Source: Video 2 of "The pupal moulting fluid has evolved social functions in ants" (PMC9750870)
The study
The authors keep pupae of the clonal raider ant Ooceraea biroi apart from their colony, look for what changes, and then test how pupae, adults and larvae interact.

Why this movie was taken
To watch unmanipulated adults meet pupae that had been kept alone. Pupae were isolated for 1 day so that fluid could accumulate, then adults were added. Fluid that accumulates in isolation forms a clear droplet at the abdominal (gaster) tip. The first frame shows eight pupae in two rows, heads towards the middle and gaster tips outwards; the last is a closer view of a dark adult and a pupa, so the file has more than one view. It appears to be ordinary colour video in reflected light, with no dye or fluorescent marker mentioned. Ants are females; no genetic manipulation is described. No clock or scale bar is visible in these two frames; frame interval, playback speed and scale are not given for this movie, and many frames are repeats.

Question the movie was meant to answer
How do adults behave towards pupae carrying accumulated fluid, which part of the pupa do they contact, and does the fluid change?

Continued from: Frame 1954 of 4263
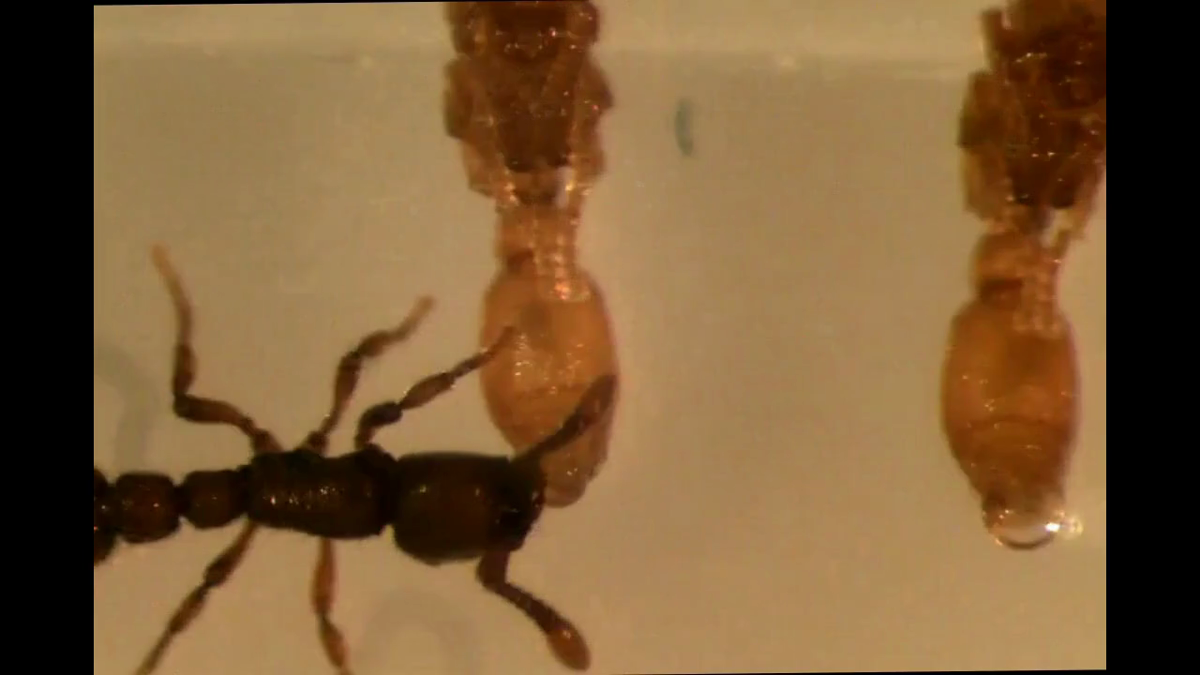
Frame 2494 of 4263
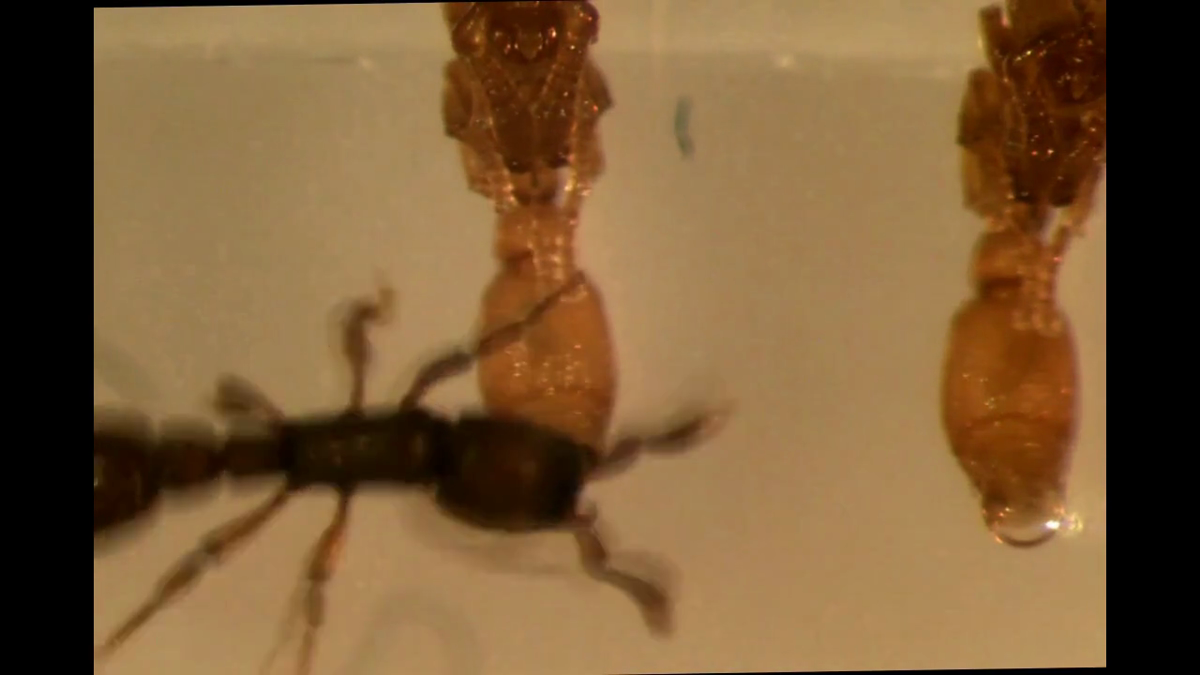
The second pupa proves to be drained too, and the adult has shifted from one long hold to repeated checks of its gaster. For most of the interval she kept her mouth end on the tip with one foreleg braced on the gaster, moving little except her antennae. Her head then slid just past the tip, exposing it bare and pointed where the opening view had shown a bead. A curved mandible stood open beside it, with no drop held there. This strengthens the view that she feeds from pupae in series.

She did not leave. She moved her head up onto the side of the gaster, one foreleg reaching to the tip and antennae sweeping, and has now come back down across the tip. Ending one hold in renewed probing resembles the first visit, and suggests that she samples a tip by taste and touch after its fluid has gone; grooming would look similar.

A bright glint at the front of her head during the hold could be fluid at the mouthparts, but shiny cuticle would look the same.

The untouched neighbour keeps its bead with no visible shrinkage throughout, so evaporation or resorption is negligible over this period. She has not reached that pupa.

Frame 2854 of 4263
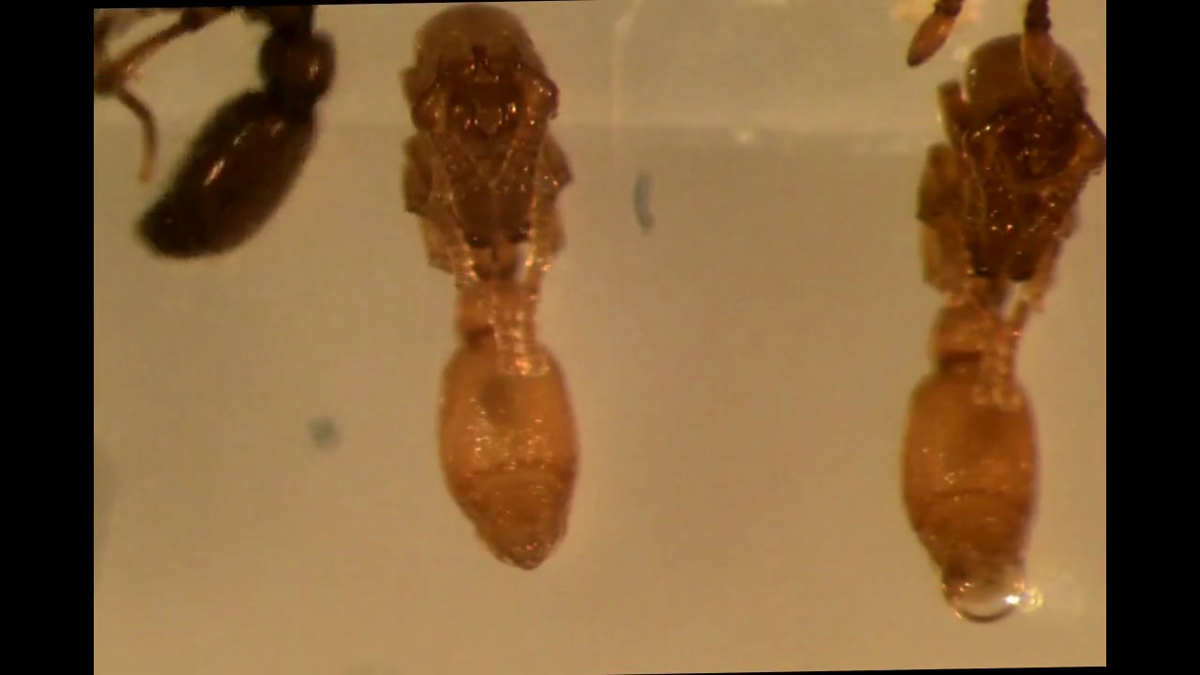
The second pupa is now fully exposed and carries no droplet: its gaster tapers to a bare tip, while the untouched neighbour keeps a full clear bead. This pupa had a bead in the opening view, so two visits have ended with the same outcome, which strengthens the case for drinking, although licking the tip clean would look similar. Its gaster keeps its form, and no fluid re-forms once the adult has left the tip.

She first made several more short checks of the emptied tip. She did not go on to the full bead, but turned quickly along the gaster, settled beside the pupa with her head toward its head end, then walked away. The bead therefore does not reliably draw an adult from this distance; probably she needs close-range smell or contact to find it. Partial satiation, or a switch to inspecting the pupa's body, is also possible.

A shift of the view also brings the full pupa's head into sight, with two antennae over it. They must belong to a second adult, since the first is still in view elsewhere. She may have been there all along, hardly moving, at the head end and not at the fluid.

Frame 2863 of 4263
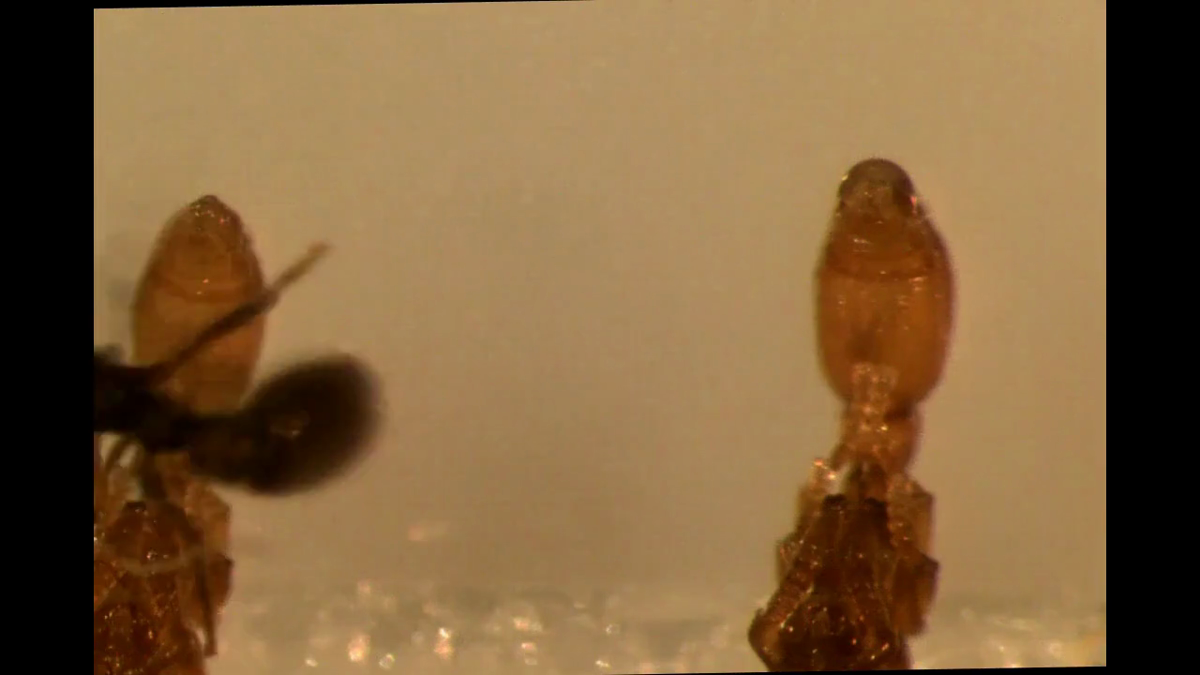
The view has jumped to another part of the group, so nothing here follows directly from the last scene. Two pupae with gaster tips pointing the opposite way belong to the upper row; their spacing and the marks between them match its third and end pupae, so these are probably two of the original eight. They are in different fluid states. One has a bare, pointed tip, while its neighbour's tip is rounded by a glassy cap with glints along both sides, probably a clinging droplet.

Both carried droplets in the opening view, so the bare pupa has lost its fluid unseen. Drinking by an adult fits the earlier visits, but no removal is shown here, and the time skipped is unknown.

An adult stands across the bare pupa's waist, out of focus because she is raised above it, with her head beyond the view and one leg stretched over its gaster. She is probably walking over it or inspecting its body, not feeding at the tip. Whether she is one of the two adults seen before cannot be told.

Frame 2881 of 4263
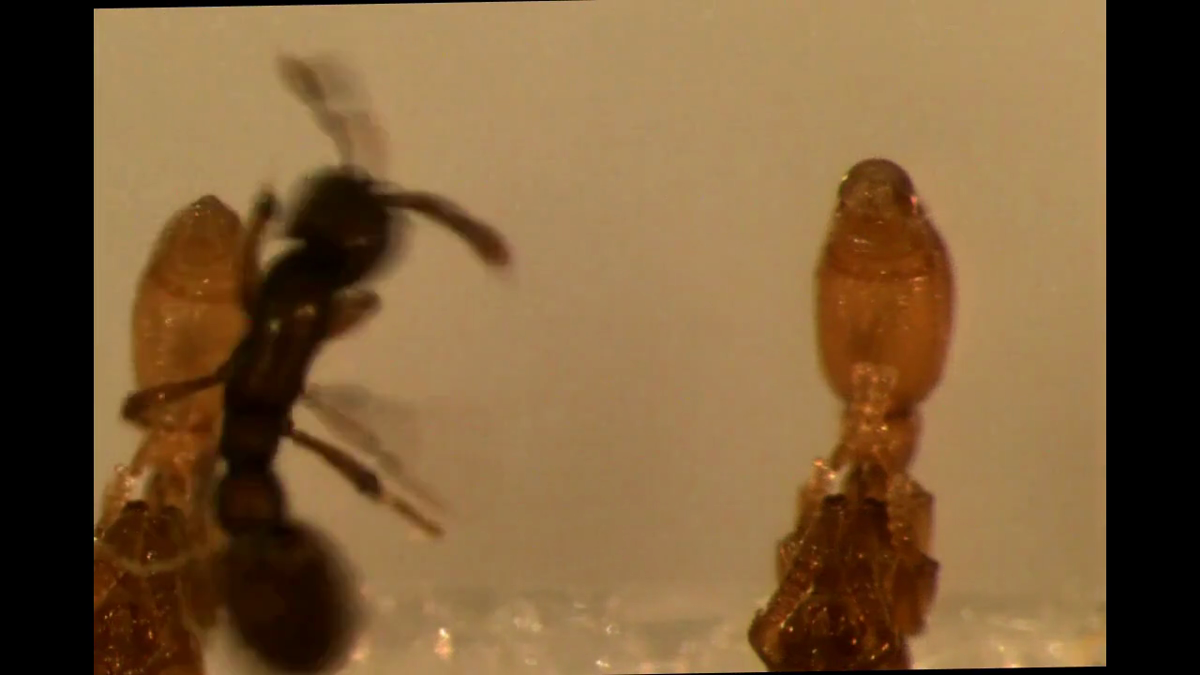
The adult is searching rather than feeding: she turned on the bare pupa, swept her head past its emptied gaster tip from one side to the other, and did not stop. Her forebody first swung up beside the tip with her antennae in motion, then crossed to the far side, where her head now points away into the gap, one antenna reaching toward the capped pupa. Her legs still touch the gaster, so she is probably using it as a foothold.

This supports my reading that she was walking over or inspecting this pupa. A tip without fluid again failed to hold an adult that came very close, which fits fluid taste or odour, not the gaster itself, as the cue for a long mouth contact. Satiation could also explain it, since her history is unknown.

The capped neighbour keeps its clear cap unchanged. She has not touched it, and whether she is heading there is not yet settled.

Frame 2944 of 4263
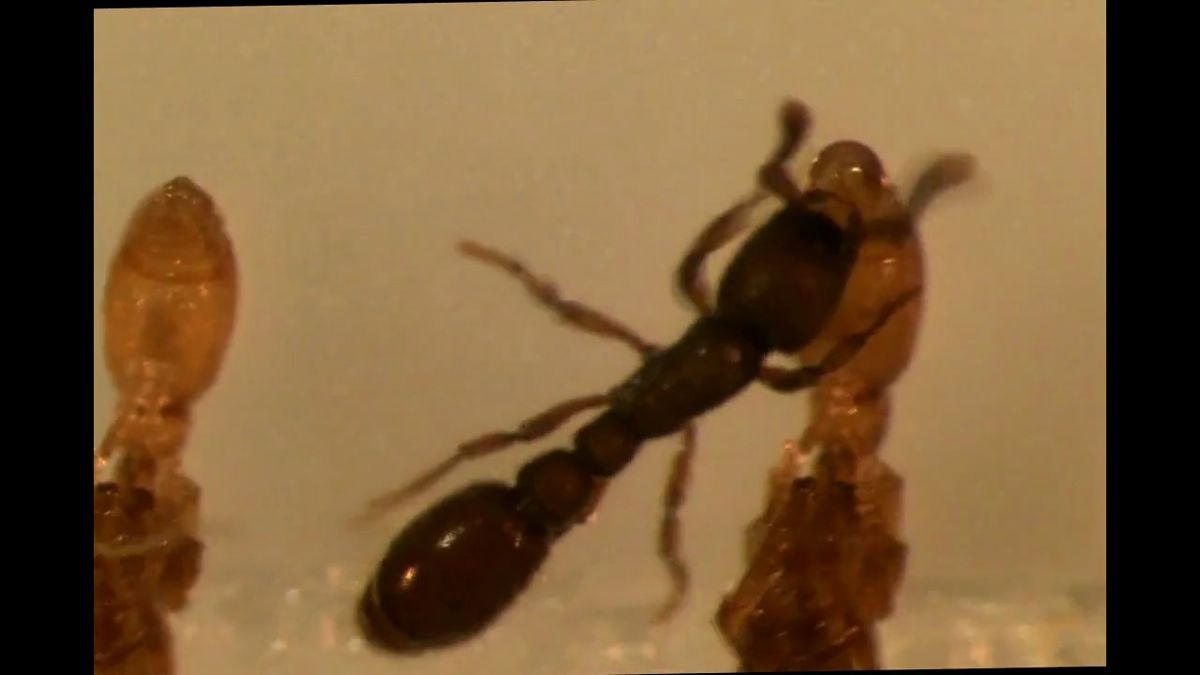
The adult has found the fluid-bearing pupa and is working along its body toward the droplet, which settles where she was heading. She left the bare pupa, crossed the gap quickly, then slowed on contact. Her head first met the gaster, dropped back toward its base, and then moved steadily toward the tip, her antennae brushing the surface ahead of her. They now flank the tip, with her mouth end just short of the fluid.

The switch from fast walking to slow, directed probing suggests a close-range search guided by antennal smell and touch, probably following fluid odour or a trace of it on the cuticle. It resembles the first close-up approach, from body to fluid source. Chance contact followed by routine inspection could look similar, but passing the dry tip without stopping makes it less likely.

The fluid still stands as a rounded bead, more compact than the clinging cap I described, with no visible loss. Drinking has not been shown here.

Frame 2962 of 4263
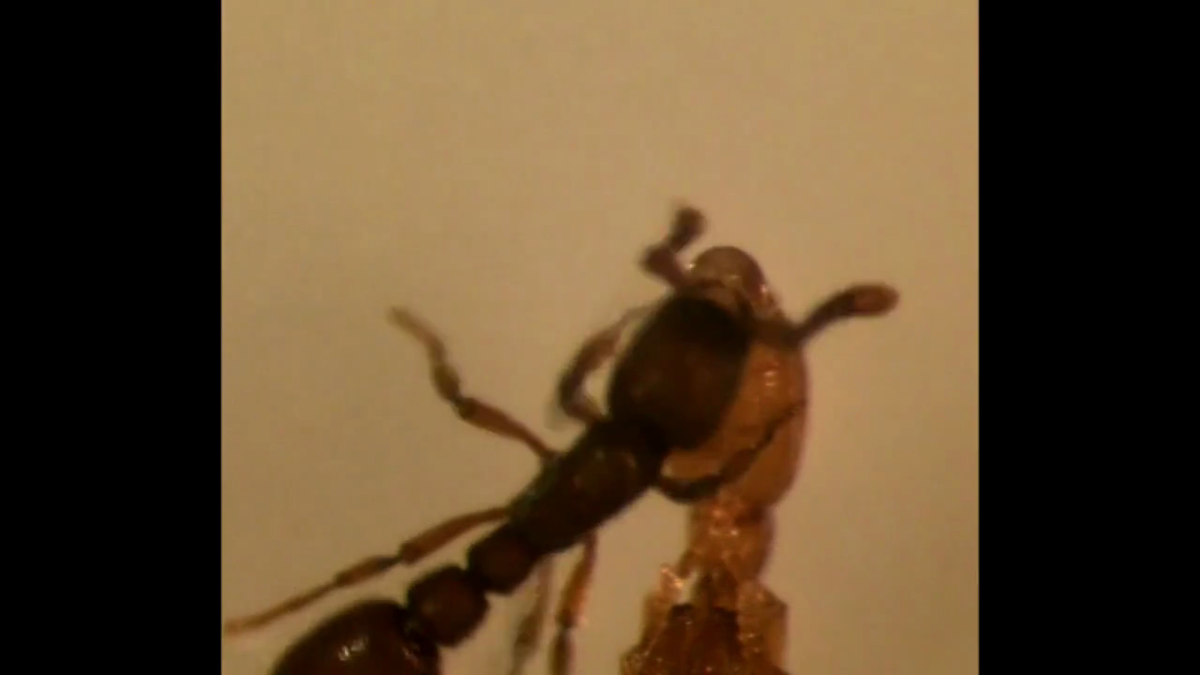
The adult has stopped advancing and now holds her mouth end at the base of the fluid bead, so her search has given way to what is probably the start of drinking. Her head stays against the gaster beside the tip and one foreleg still lies across it, while the antenna beyond the gaster, blurred by probing before, is now sharp and held out to the side. The same braced posture came before the first droplet's disappearance. In ants generally, taste receptors on the mouthparts help trigger licking once they meet a suitable liquid, and that contact probably keeps her in place here.

The bead still stands rounded above her head with no convincing shrinkage, so removal is not yet shown; a small sip or inspection by taste would look the same. The pupa stays immobile. The shift of both animals together comes from a moving view, not from her pulling the pupa.

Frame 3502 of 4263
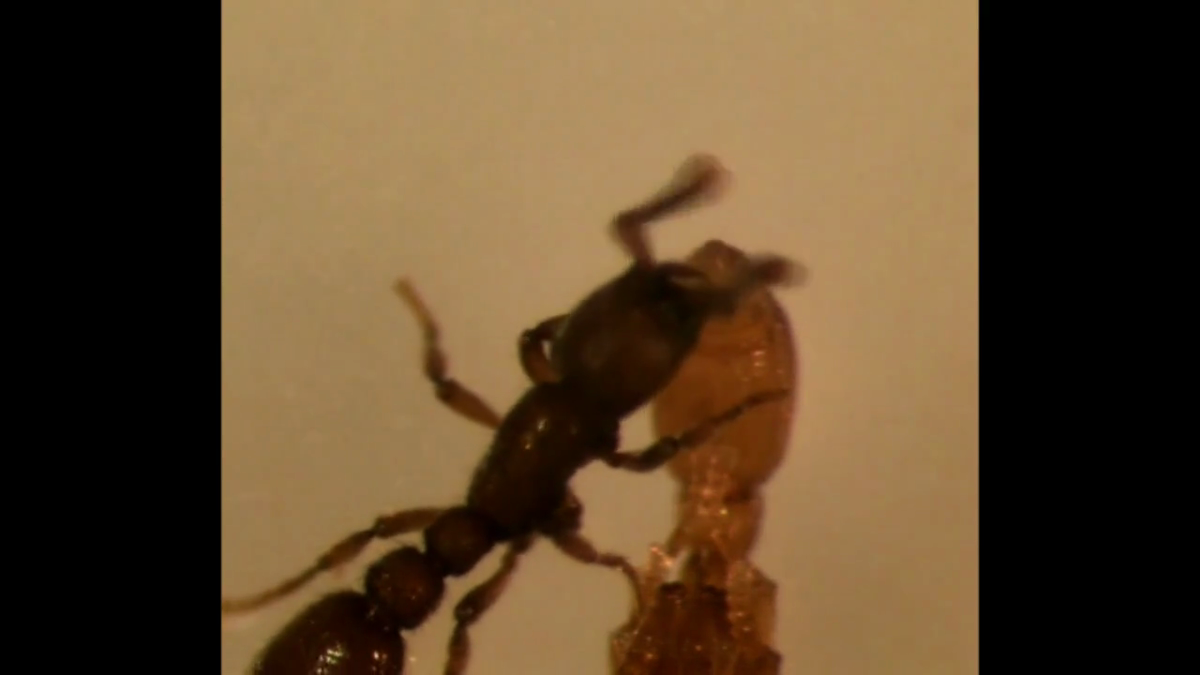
The adult has probably drunk most of this pupa's fluid, and this case is as clear as the first because the same tip was seen close up before and after contact. The rounded bead is gone and the gaster now ends in a small, angular tip with at most a thin clear remnant.

She first drew her head back to the side of the tip, then held her mouth end there almost motionless, one foreleg braced on the gaster, one antenna raised and the other laid over the fluid. The bead already stood lower early in the hold. When that antenna shifted, a rounded dome still showed partway through, and only late in the hold was the tip bare and pointed, so the fluid went gradually. Repeated licking and pharyngeal pumping would fit such stillness and slow loss, though neither can be seen.

At the end her head shifts forward and both antennae sweep again. Falling fluid contact probably turns her from feeding to renewed probing, although she has not left. The gaster stays full, which again favours removal of external fluid over wounding.

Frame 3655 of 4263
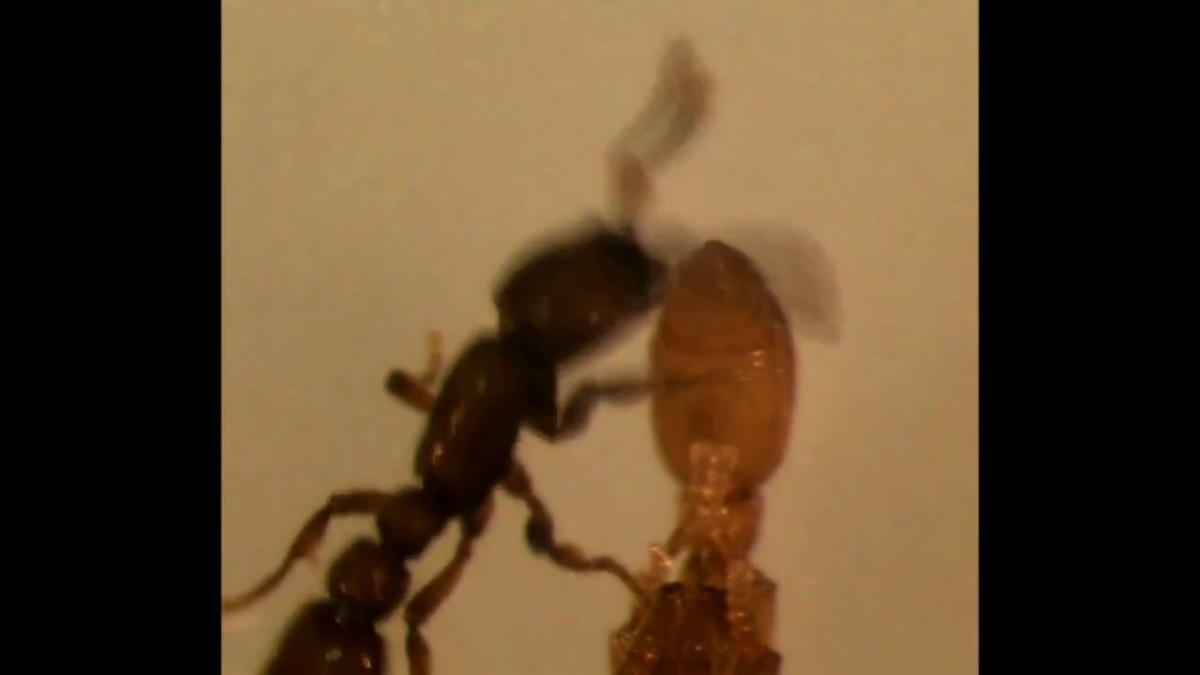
This pupa is now clearly drained, and the adult has shifted from one steady hold to short, repeated checks of its gaster tip. She first kept her head beside the tip with her antennae spread, dipped back over the gaster, then lifted her head completely clear. That exposed a bare, pointed tip without a bead, confirming the loss I inferred when an antenna still partly hid it.

While her head was raised, paler mouthparts or mandibles showed at its front, with no obvious drop held between them, and a foreleg rested on the tip itself. This favours swallowing over carrying the fluid away as an external drop, though a thin film would not show.

She then brought her head quickly back to the tip, antennae sweeping and foreleg moving across the gaster. Repeated checks also followed the long hold in the second close-up encounter, so depletion does not release an adult at once; residual moisture or odour probably draws her back to lick or inspect. The pupa remains immobile, and its gaster keeps its full shape.

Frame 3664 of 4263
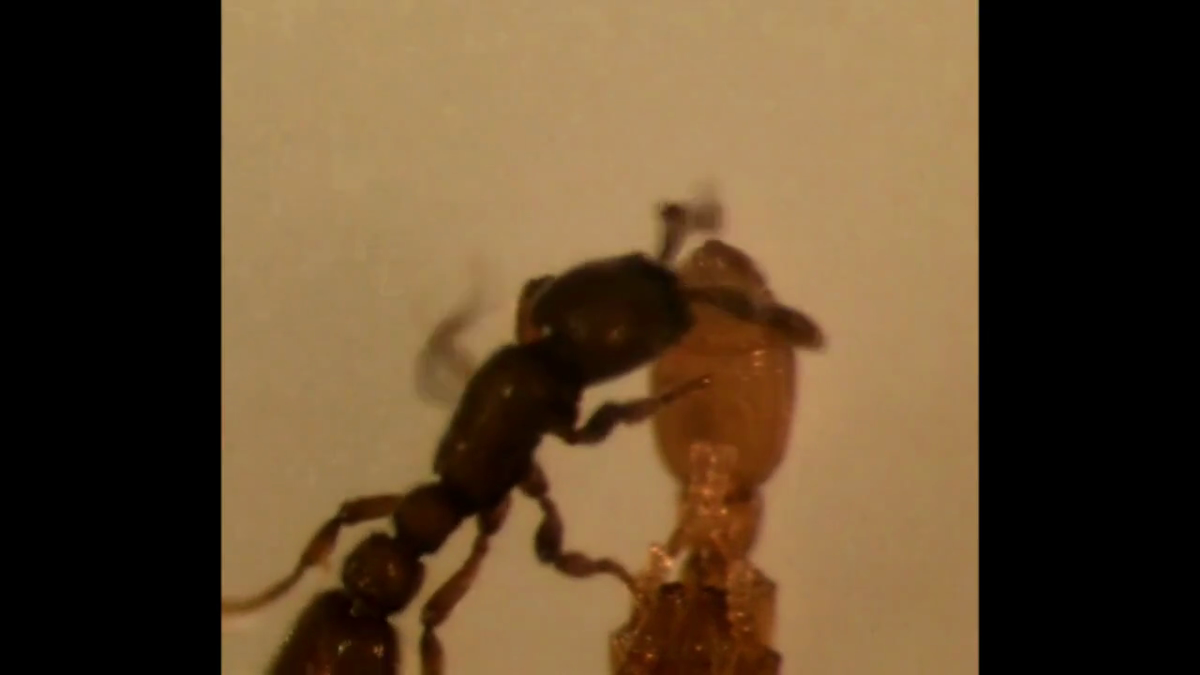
The adult is still inspecting the drained pupa, but her contact has slid off the emptied tip and onto the side of the gaster, toward its base. Her head has dropped and steadied there, one antenna now lies across the gaster just below the tip, and the other still flicks beside it. This fits a search by antennal touch and smell for any remaining fluid better than a renewed drink, although brief licking cannot be excluded because her mouthparts are hidden.

The tip stays bare and angular, so no fluid has re-formed over this short interval.

One foreleg keeps its foothold on the gaster, while the raised middle leg on the opposite side swings beside her thorax. She is probably shifting her stance as her weight moves over the pupa.

